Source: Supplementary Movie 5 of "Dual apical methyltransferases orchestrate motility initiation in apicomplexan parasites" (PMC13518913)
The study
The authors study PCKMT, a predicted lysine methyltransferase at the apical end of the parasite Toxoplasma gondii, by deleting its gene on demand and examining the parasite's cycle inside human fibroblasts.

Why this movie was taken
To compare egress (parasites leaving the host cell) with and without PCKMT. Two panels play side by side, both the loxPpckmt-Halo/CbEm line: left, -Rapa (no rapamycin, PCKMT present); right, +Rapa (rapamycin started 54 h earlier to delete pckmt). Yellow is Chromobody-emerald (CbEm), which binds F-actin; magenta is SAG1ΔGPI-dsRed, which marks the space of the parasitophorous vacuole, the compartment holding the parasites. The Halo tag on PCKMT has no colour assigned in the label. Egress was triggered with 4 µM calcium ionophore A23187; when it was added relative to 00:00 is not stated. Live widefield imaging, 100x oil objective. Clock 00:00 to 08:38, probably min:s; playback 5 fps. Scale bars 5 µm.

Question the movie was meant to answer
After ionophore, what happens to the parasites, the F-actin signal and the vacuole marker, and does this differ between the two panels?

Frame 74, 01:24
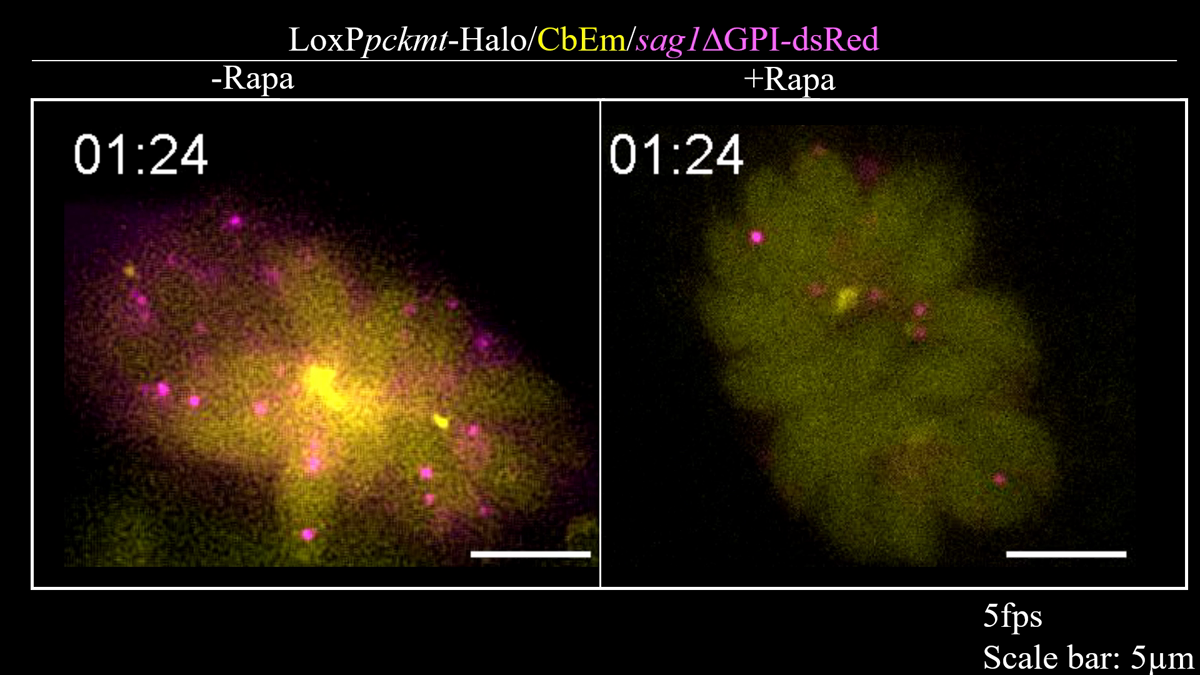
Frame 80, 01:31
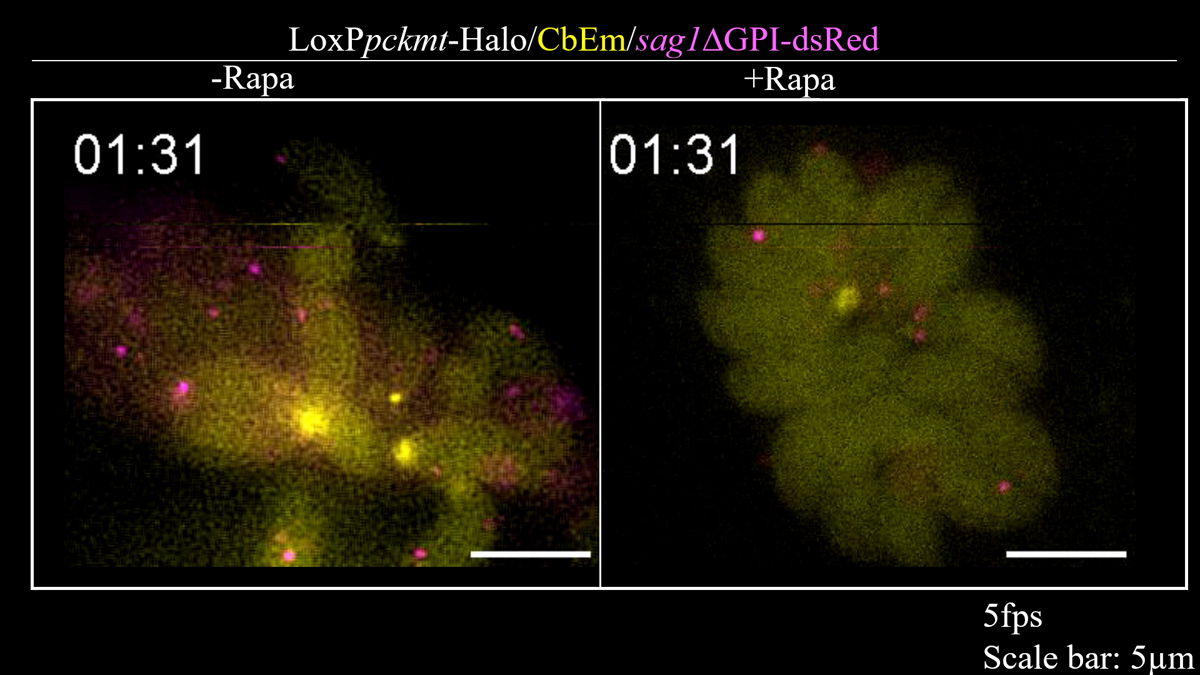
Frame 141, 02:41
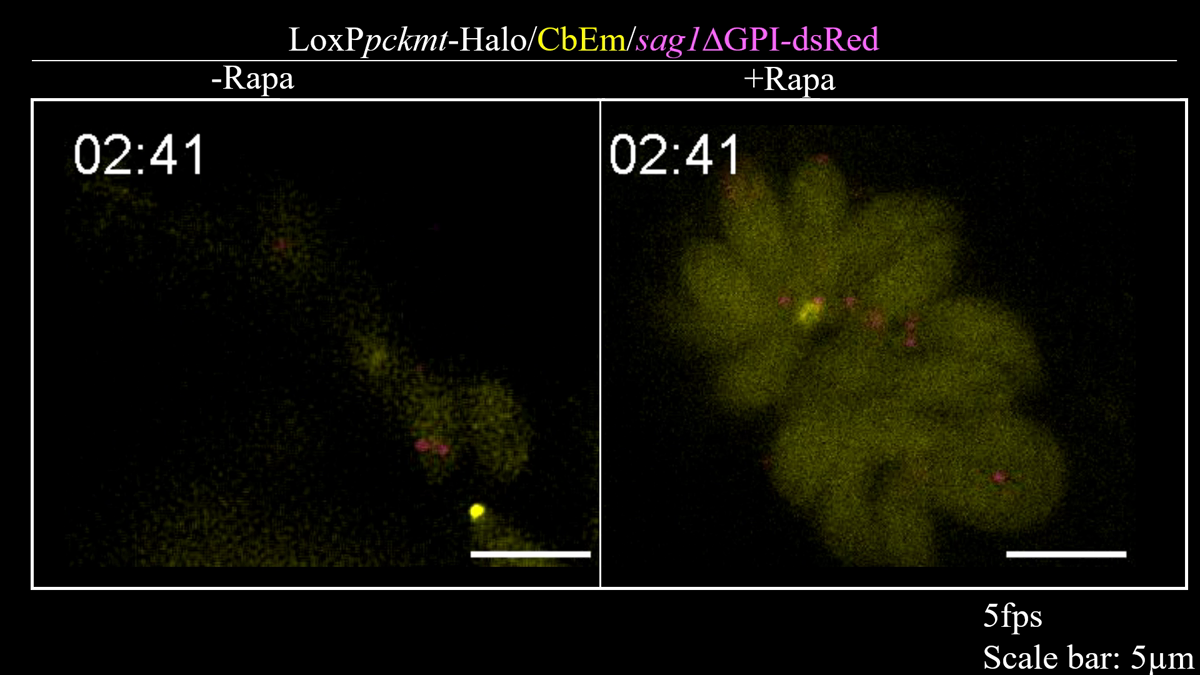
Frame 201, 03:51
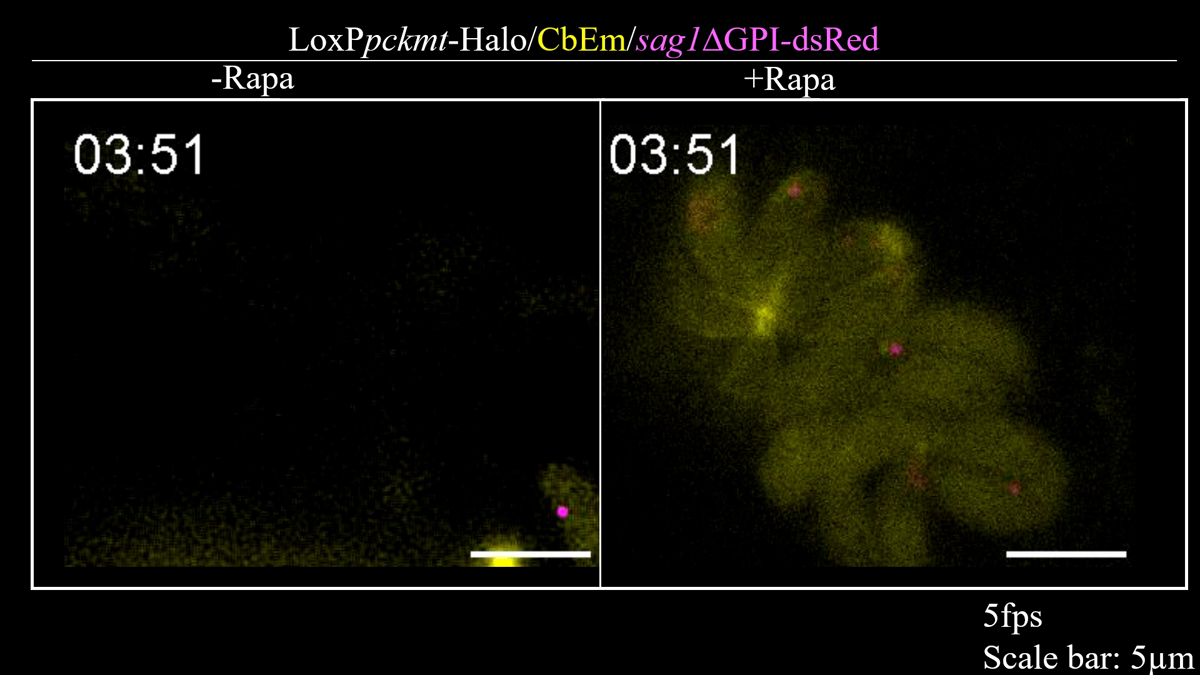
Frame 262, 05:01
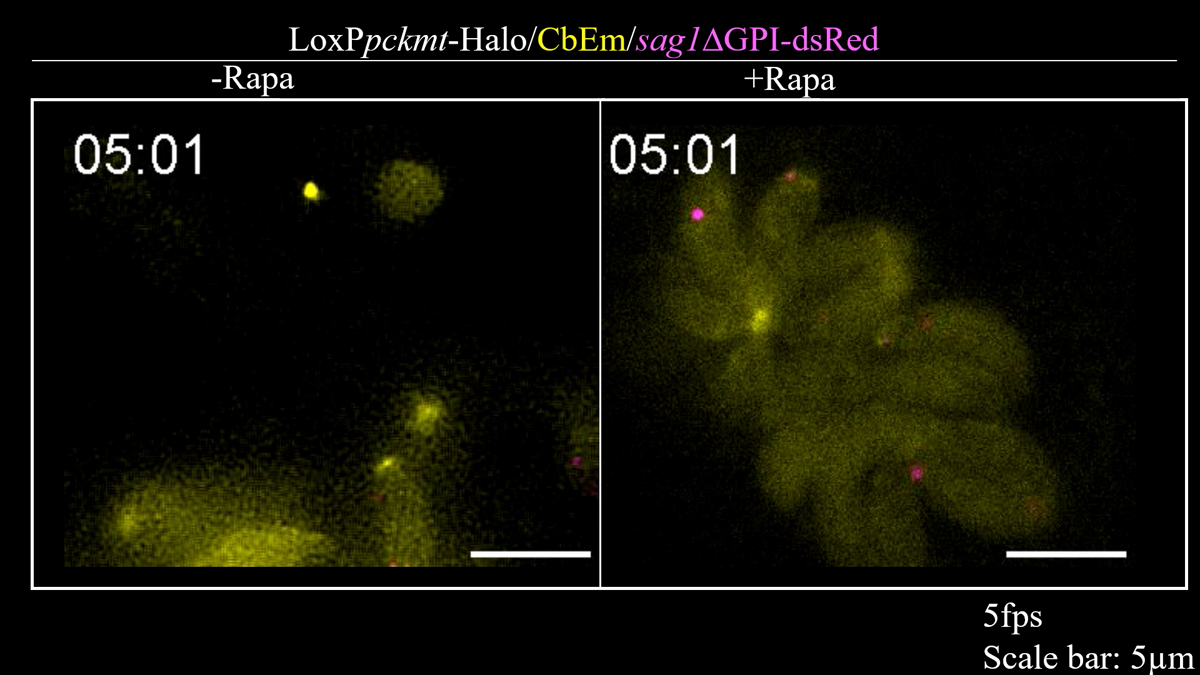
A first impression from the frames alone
Vacuole opening is uncoupled from departure: +Rapa parasites stay packed for over seven minutes after the vacuole marker drains. Seen: SAG1ΔGPI-dsRed drains from both vacuoles by 01:24. The -Rapa parasites move out from 01:31, whereas the +Rapa parasites stay clustered to 08:38. Known: loss of the apical methyltransferase AKMT also leaves permeabilised, unmoving rosettes. Inference: if deletion worked, PCKMT acts after microneme-dependent opening, at motor activation, actin flux or adhesion. This is the comparison the movie was designed for, so the novelty lies in where the block falls. One vacuole per condition, and deletion is not shown.

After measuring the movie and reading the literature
Vacuole opens, but parasites lacking PCKMT stay put
In the one vacuole shown per condition, the marker filling the vacuole escaped with or without rapamycin treatment to delete PCKMT, but only the untreated parasites left, which is what the source paper itself reports.

First, the limits. The movie shows one vacuole per condition. It does not show that PCKMT was lost in the +Rapa vacuole, and it tests neither secretion nor rescue. No other movie supplied shows egress; Movies 4 and 6 show gliding.

The question was whether losing PCKMT stops Toxoplasma from opening its vacuole or from leaving it. In these two vacuoles the answer is clear. The vacuole marker falls abruptly in both: in +Rapa between 01:10 and 01:17, in -Rapa mainly between 01:17 and 01:31. So the +Rapa vacuole opened slightly earlier, and the first reader's 'both by 01:24' is nearly right. The yellow signal hardly changes and marker puncta remain, so this is not bleaching.

Then the two diverge. The -Rapa area falls 83% by 02:41 and 91% by 03:30. The +Rapa parasites keep 93% of their area to about 08:10 and stay clustered for over seven minutes. Two measurements complicate this: the -Rapa area later rises as yellow objects come back into view, so area is not a count, and the +Rapa outline overlaps its starting one by only 0.65 at the end. The cluster loosens, fans and shifts, and a few parasites leave focus.

The interpretation, a block at motility initiation after opening, is supported, mostly by the paper rather than by this movie. The authors say the vacuole ruptured but F-actin failed to accumulate at the posterior pole, and their legend says parasites fail to initiate motility despite rupture. They quantify egress, complement with wild-type and inactive PCKMT, score conoid extrusion and place PCKMT upstream of FRM1. Supplementary Fig. 10g shows an anti-SAG1-labelled +Rapa cluster that had not dispersed. That opening depends on microneme secretion remains inference; no such assay was found.

The uncoupling itself is long known: AKMT-null parasites permeabilised about 90% of vacuoles and dispersed from under 1%. PCKMT differs in that conoid extrusion fails, which the paper also reports.

One side observation was not found described. In the +Rapa vacuole the F-actin hub regrew about fourfold after opening, from 02:55, and had largely subsided by 05:36, with filaments along neighbouring parasites. Its peak brightness hardly changed and neighbours were tilting out of focus, so it may be partly optical. It is a single event without a control.

Verdict: the observation is real, the reading is right, and both are already in the source paper.

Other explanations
1. Natural variation or a slow vacuole. Against: +Rapa drained first, then did not leave in over 7 min; the paper quantifies the block. Cannot be excluded from n = 1. About 5%. 2. Dying or photodamaged parasites. Against: they shift and remodel F-actin from 02:55; no viability test. About 2%. 3. Marker loss is bleaching or focus change. Against: a one-time-point drop (29.6 to 7.6) with yellow nearly unchanged and marker puncta remaining. Below 1%. 4. Failed excision: would not produce a block, only weaken attribution; not testable since no Halo channel is shown.

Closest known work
PMC13518913 (source; opened, large parts read): same movie and same conclusion; nothing of the main claim is left as new. PMC3164638 (opened, passages), the nearest outside paper: delta-akmt vacuoles ~90% permeabilised after A23187 but under 1% dispersed in 10 min, and rosettes persisted; same uncoupling, different methyltransferase, with conoid extension and microneme secretion normal, whereas PCKMT loss blocks conoid extrusion. PMC6372287 (opened, passages): FRM1 depletion blocks induced egress; FRM3 makes residual-body actin. PMC12663574 (opened, passages): CGP anchors FRM1; its loss blocks motility initiation. The original CGP egress paper (source ref. 2) was not found by search and not read.

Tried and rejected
Bleaching, whole-field drift or focus, and repeated frames as causes of the stasis: distinct time points only, steady sharpness of the lower cluster. The brightest-pixel reading of a check was discarded because clock digits dominated it; hub windows replaced it. A bright edge in one +Rapa parasite: window maximum 102 at about 04:00 against 82-101 earlier, so no claim. Parasite counting: tried by eye on contrast-flattened frames, not reliable where parasites overlap.

